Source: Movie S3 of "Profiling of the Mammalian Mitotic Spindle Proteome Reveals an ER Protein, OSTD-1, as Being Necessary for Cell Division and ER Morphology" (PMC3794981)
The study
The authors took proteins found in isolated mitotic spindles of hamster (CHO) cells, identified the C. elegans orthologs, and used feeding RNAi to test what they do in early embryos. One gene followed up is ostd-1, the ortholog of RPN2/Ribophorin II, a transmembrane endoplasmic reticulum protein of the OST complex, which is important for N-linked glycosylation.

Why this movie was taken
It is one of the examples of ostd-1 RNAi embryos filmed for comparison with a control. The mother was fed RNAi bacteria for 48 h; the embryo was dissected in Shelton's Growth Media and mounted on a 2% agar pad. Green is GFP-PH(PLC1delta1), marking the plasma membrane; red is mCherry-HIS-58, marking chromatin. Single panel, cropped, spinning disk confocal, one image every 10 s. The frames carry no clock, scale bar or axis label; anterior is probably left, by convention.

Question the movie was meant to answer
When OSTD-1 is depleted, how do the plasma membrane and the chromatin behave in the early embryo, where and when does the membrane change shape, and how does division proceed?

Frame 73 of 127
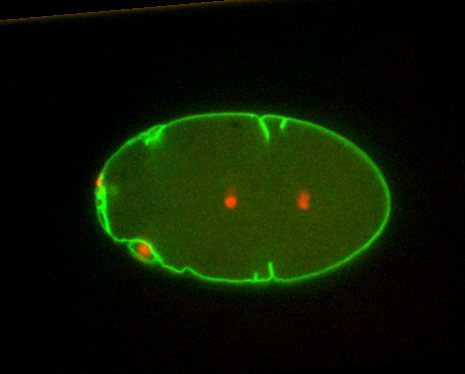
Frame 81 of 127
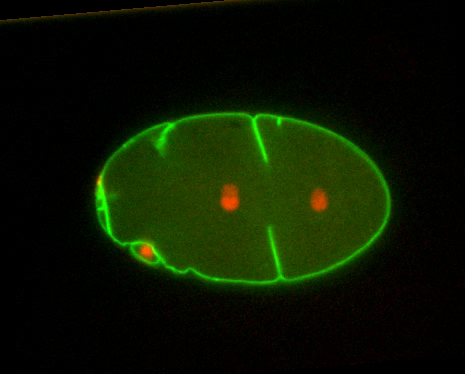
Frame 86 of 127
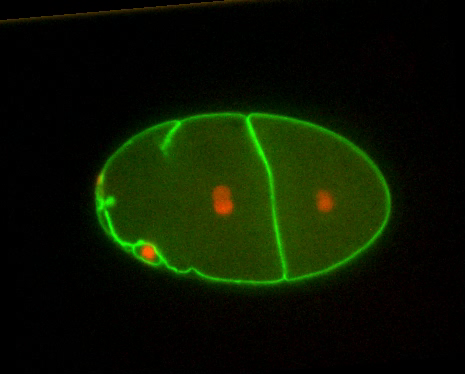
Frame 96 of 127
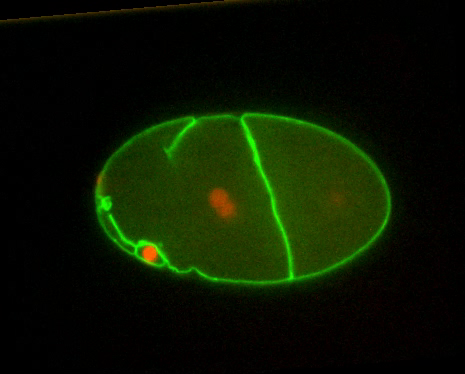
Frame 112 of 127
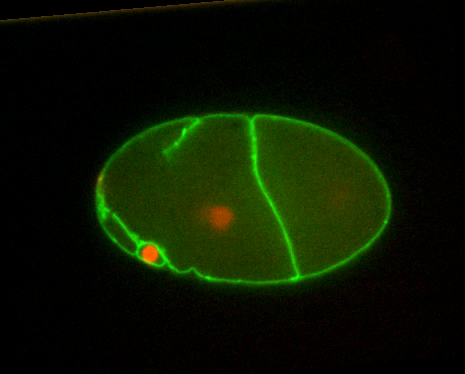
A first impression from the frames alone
The two-lobed AB nucleus may trace back to chromatin sets that already have two parts in anaphase. The notes describe two lobes from frame 81, but the close-ups show a smaller mass beside the main posterior set at frame 58. A faint companion then lies beside the compact anterior set at frames 65-76 and becomes the second lobe by frame 80. The notch persists into prophase at frames 123-127. If parental chromosome sets stayed partly apart through mitosis, two-part sets would be expected before the envelope re-forms. A curved set crossing the focal plane, or one indented nucleus, could look the same.

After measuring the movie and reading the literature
Double nucleus starts as two chromosome clumps
In three filmed worm embryos short of an ER protein, double or lobed nuclei followed chromosome sets that already lay in two clumps before the nuclei grew; that each clump comes from one parent is likely but was not tested.

After fertilisation the worm egg holds two pronuclei, whose chromosomes normally mix on one spindle and end in one nucleus per daughter. After ostd-1 RNAi the anterior daughter in this movie has a two-lobed nucleus. When did the two parts arise?

What cannot be tested comes first. No movie opened labels the parents, or shows envelope and chromatin together, so parentage is tested in 0 of 3 embryos. In this movie early anaphase (55-58) is saturated and the fits are indecisive. The posterior notch at 58 is ordinary; the control is more indented.

What is seen: from about frame 65 a faint companion lies beside the anterior mass and grows without a break into the upper lobe. The pair moves from 7 px apart at 66 to 14 at 88 and 19 at 114, and two spots beat one ellipse by 1.9-2.9 fold at 66-80, against 1.05-1.52 in the control. Two parts therefore preceded nuclear growth. Earlier, one pronucleus condensed ahead of the other and two masses lay apart at 37-41, but focus is lost before they can be followed.

Two-part sets precede double or lobed nuclei in 3 of 3 ostd-1 chromatin movies opened and in 0 of 2 controls; of five scoreable daughters two have separate nuclei, two are lobed and one is single. S5 is clearest: two clusters, divided plate, split sets, two round nuclei. A plate test added on review shows that the control plate also starts waisted but fills in before anaphase (0.68 to 0.87-0.99), while S5's waist persists (0.69-0.85 at 71-77), apart from fading to 0.90 at frame 70. That is one embryo against one control.

Other evidence limits the claim. S5's posterior set was waisted yet made one nucleus. The printed S6 embryo has one round anterior nucleus, and Fig 3B t and Fig 2 show more than two nuclei together, which two parental sets alone cannot explain.

My reading is that parental sets stayed partly unmixed, perhaps alongside failed karyomere fusion. The authors print these nuclei, count micronuclei in 11/14 two-cell embryos and infer failed karyomere fusion. Paired nuclei from unmixed parental sets are established for lamin and PLK-1. The new part is only a suggested link to ostd-1. Parent-labelled histone with an inner-envelope marker, imaged in z, would decide it.

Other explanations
(1) Karyomere-fusion failure, the authors' reading: one set forms several small nuclei that do not fuse. For: micronuclei in 11/14 two-cell embryos; more than two nuclei in Fig 3B t, the Fig 2 ostd-1 panel and S10. Against as sole cause: two parts precede nuclear growth in 3 of 3 chromatin movies, and already at metaphase in S5. About 25% as the main cause in S3; it may coexist.
(2) One curved or tilted set and one indented nucleus. For: single plane, saturation, indecisive frames 55-58, curved control sets. Against: two growing, rotating lobes over about 60 frames. About 15% for S3; excluded for S5 AB and S2 P1, where separate discs are seen.
(3) Focus or compression artefact: under 3% for the anterior lobes.
(4) Missegregation or trailing DNA, as in ribo-1: no bridge or fragment noticed here; about 2-5%.

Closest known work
Nearest: PMC7544505 (passages opened). Envelope persisting between pronuclei keeps parental sets separate, giving two DNA masses per pole and paired nuclei; parentage proved with photoconverted histone in lmn-1 8A. Same order and shape; differs in gene and in having proof. It cites earlier cases including lipin (Golden 2009; Gorjanacz and Mattaj 2009) and Bahmanyar 2014, known to me only through it.
PMC8956289 (passages opened): paired nuclei as readout of failed membrane scission; single-cell paired nuclei occur too (9% in gfp::lmn-1 8A), like S5's AB-only outcome.
PMC3653792 (passages opened): ribo-1 RNAi, same OST complex: multiple nuclei of similar size side by side, trailing DNA; ostd-1 gives similar missegregation. No parental separation in the passages read.
PMC10355831: abstract only.
Left as new: only the link from ostd-1 depletion to persistently divided sets, as a hypothesis. One OST-specific search found no such report; that search is limited.

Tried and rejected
Axis dip fails in S3 before frame 97 because red saturates; it does find S2's separate P1 nuclei (0.31-0.39), so the near-zero S3 anaphase values are uninformative, not negative. Vertical waist does not separate S3 (0.86-1.0) or S2 (0.82-1.0 at 56-68) from control S1 (0.73-1.0, including 0.73 at frame 60); it was kept only for S5 against S4, and even there several S5 frames (84-86) read 1.0. The long-axis plate waist was kept, with the S5 exception at frame 70 (0.90). Posterior notch at 58 rejected: control more indented. Assigning lobes to sperm or oocyte abandoned: frames 42-51 defocused.

